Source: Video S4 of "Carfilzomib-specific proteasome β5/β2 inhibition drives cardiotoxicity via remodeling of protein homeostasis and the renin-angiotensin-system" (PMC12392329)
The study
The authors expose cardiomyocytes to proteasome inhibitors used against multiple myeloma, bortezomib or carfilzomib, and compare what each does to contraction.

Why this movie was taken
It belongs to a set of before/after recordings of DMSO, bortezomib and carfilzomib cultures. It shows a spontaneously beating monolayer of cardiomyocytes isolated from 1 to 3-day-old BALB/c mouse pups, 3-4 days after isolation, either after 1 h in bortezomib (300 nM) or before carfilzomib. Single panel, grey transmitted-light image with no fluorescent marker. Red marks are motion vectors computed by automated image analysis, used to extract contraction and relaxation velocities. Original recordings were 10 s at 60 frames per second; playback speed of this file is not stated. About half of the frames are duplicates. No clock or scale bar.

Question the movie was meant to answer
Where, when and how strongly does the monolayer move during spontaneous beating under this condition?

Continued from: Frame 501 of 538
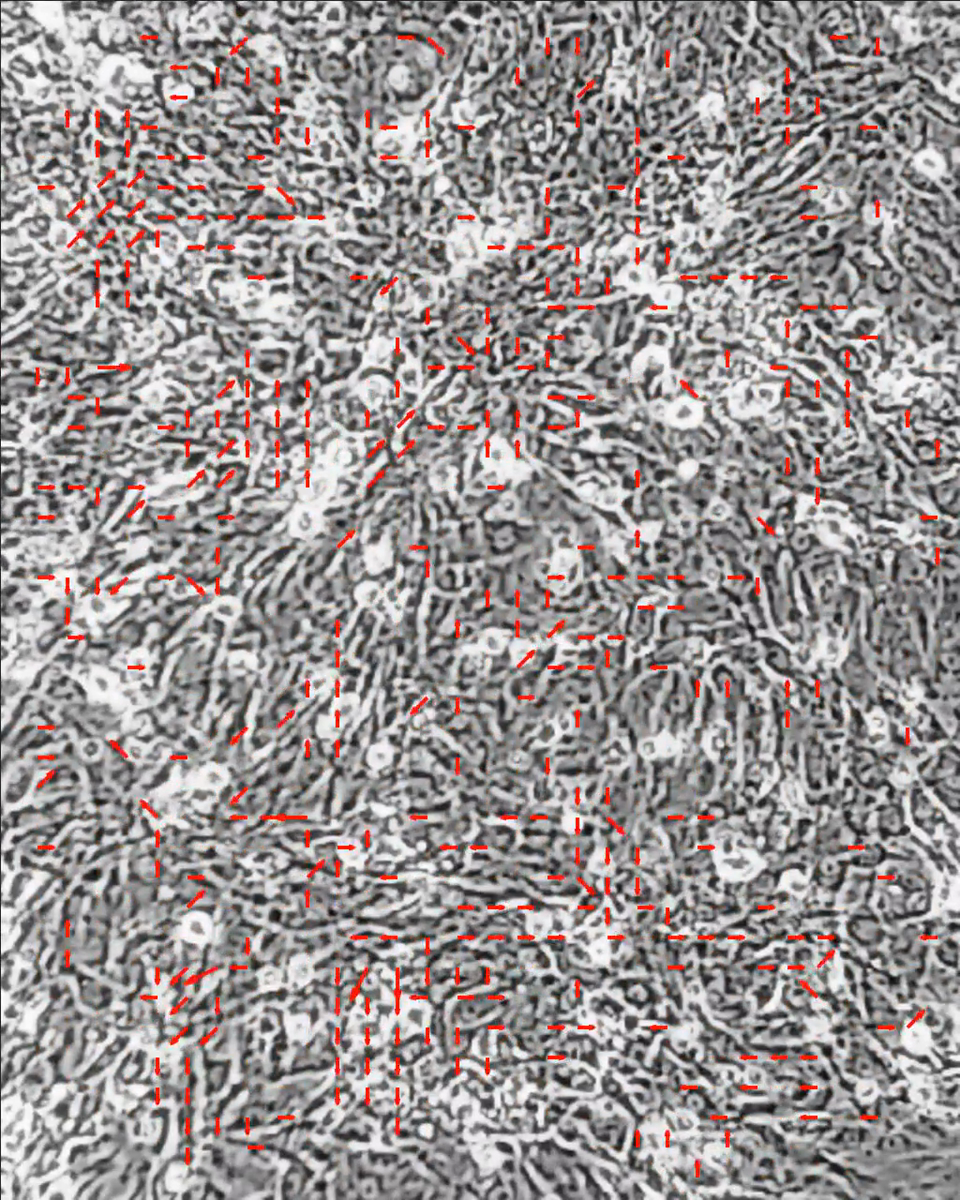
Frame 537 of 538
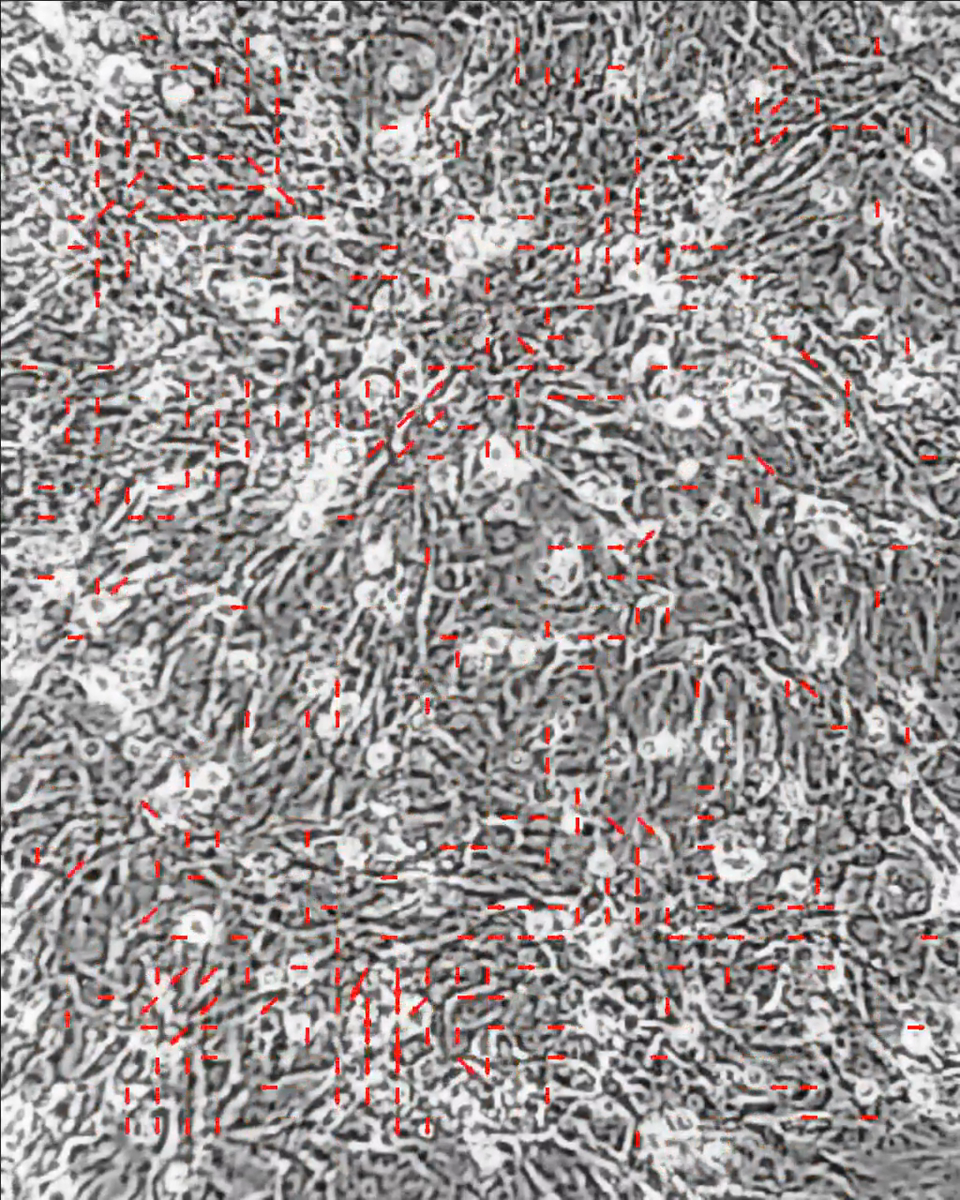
The monolayer completes two more contractions and ends partway through relaxation: the lower patch moves downward, upper-left cells still recoil and the oblique bundle slides. In between, the sheet twice falls almost motionless, so calcium is probably still cleared and cross-bridges released before each new action potential. After each rest the lower patch moves upward in contraction, motion becomes sparse and mixed at the turnaround near peak shortening, and the patch then recoils; in the completed beat the oblique bundle and upper-right cluster join late.

Across the movie, the lower and upper-left regions move farthest, contraction is brief, and relaxation is longer and regionally staggered. The drawn vectors change scale, but the tissue itself shows that the average displacement varies by only about one per cent from beat to beat, with no decline. If this is the bortezomib culture, one hour did not stop coordinated beating or diastolic rest; subtler slowing needs the paired recording.

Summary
Neonatal mouse heart cells form a coupled sheet that beats spontaneously. From other work, action potentials spread through gap junctions, calcium release drives myosin shortening, and calcium reuptake with elastic recoil restores length. Here the strokes are assigned from motion: the tissue leaves a long resting position quickly and returns slowly.

The rhythm stays regular from frame 1 to 537, at 17.2 file frames per beat (spread about 0.15 frame, 31 contractions); playback speed is unknown, so absolute rate is too. Contraction takes about four frames and is nearly sheet-wide, with the dense lower patch moving upward. Relaxation takes six or more and is uneven. Early on, the upper-left and left-hand cells recoil with the lower patch (frames 1, 537). Later, the left quietens while the oblique central bundle slides along its axis and cells beneath it move downward (frames 159, 365); frame 243 lies between these stages. The sheet returns to near rest between beats, including just before the end, so neither rhythm failure nor sustained contracture appears. The tissue stays intact without visible rearrangement.

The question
The movie answers most of this in relative terms. Where: motion involves most of the monolayer, farthest in the lower patch (about 3.6 times the field average) and the upper-left cells, with the oblique bundle prominent late in relaxation (frames 1, 159, 243, 365, 537). When: beats recur every 17.2 frames, but not in known seconds. How strongly: average peak displacement varies by only about 1% between beats, and the fastest shortening is about twice the fastest recoil; without a scale or clock these are not absolute velocities. Treatment is not labelled, though the set's six files match six videos and this appears to be the fourth, which favours bortezomib. The last file of the set shows almost no motion, so loss of beating would have been obvious here. If this is bortezomib, coordinated beating and diastolic rest survived one hour. The other recordings show different fields, so modest slowing or weakening cannot be judged.

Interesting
1. Relaxation passes between regions in a repeatable order (frames 159 and 365 match closely). Left-edge cells are half relaxed about one and a half frames before the lower patch, and a lower-left margin nearly three frames after it, in every stretch of the movie. Fixed differences in tension, stiffness or calcium clearance could cause this. I am sure of the order, unsure of the cause. Calcium imaging with traction-force microscopy, with and without partial SERCA inhibition, would separate these.

2. The lower patch, the upper-left margin and the left edge move first at contraction onset (just before frames 243, 361 and 433). The patch probably just crosses the detection threshold sooner, because relative to its own excursion it keeps pace with the sheet. The left edge and upper-left margin truly lead, by about half a frame, and the right side lags, so excitation probably enters from the left; I hold this with moderate confidence. High-speed voltage mapping would locate the activation site.

3. Cells beneath the oblique bundle are still being drawn upward while the rest of the sheet relaxes, and reverse only late (between frames 361 and 365). Their peak comes about four frames after that of the lower patch. Stretched neighbours may be pulling them, and some could be fibroblasts. The reversal recurs in each beat and is real; its cause is a guess. Laser-cutting the junctions to the bundle, then staining for troponin and vimentin, would test both ideas.

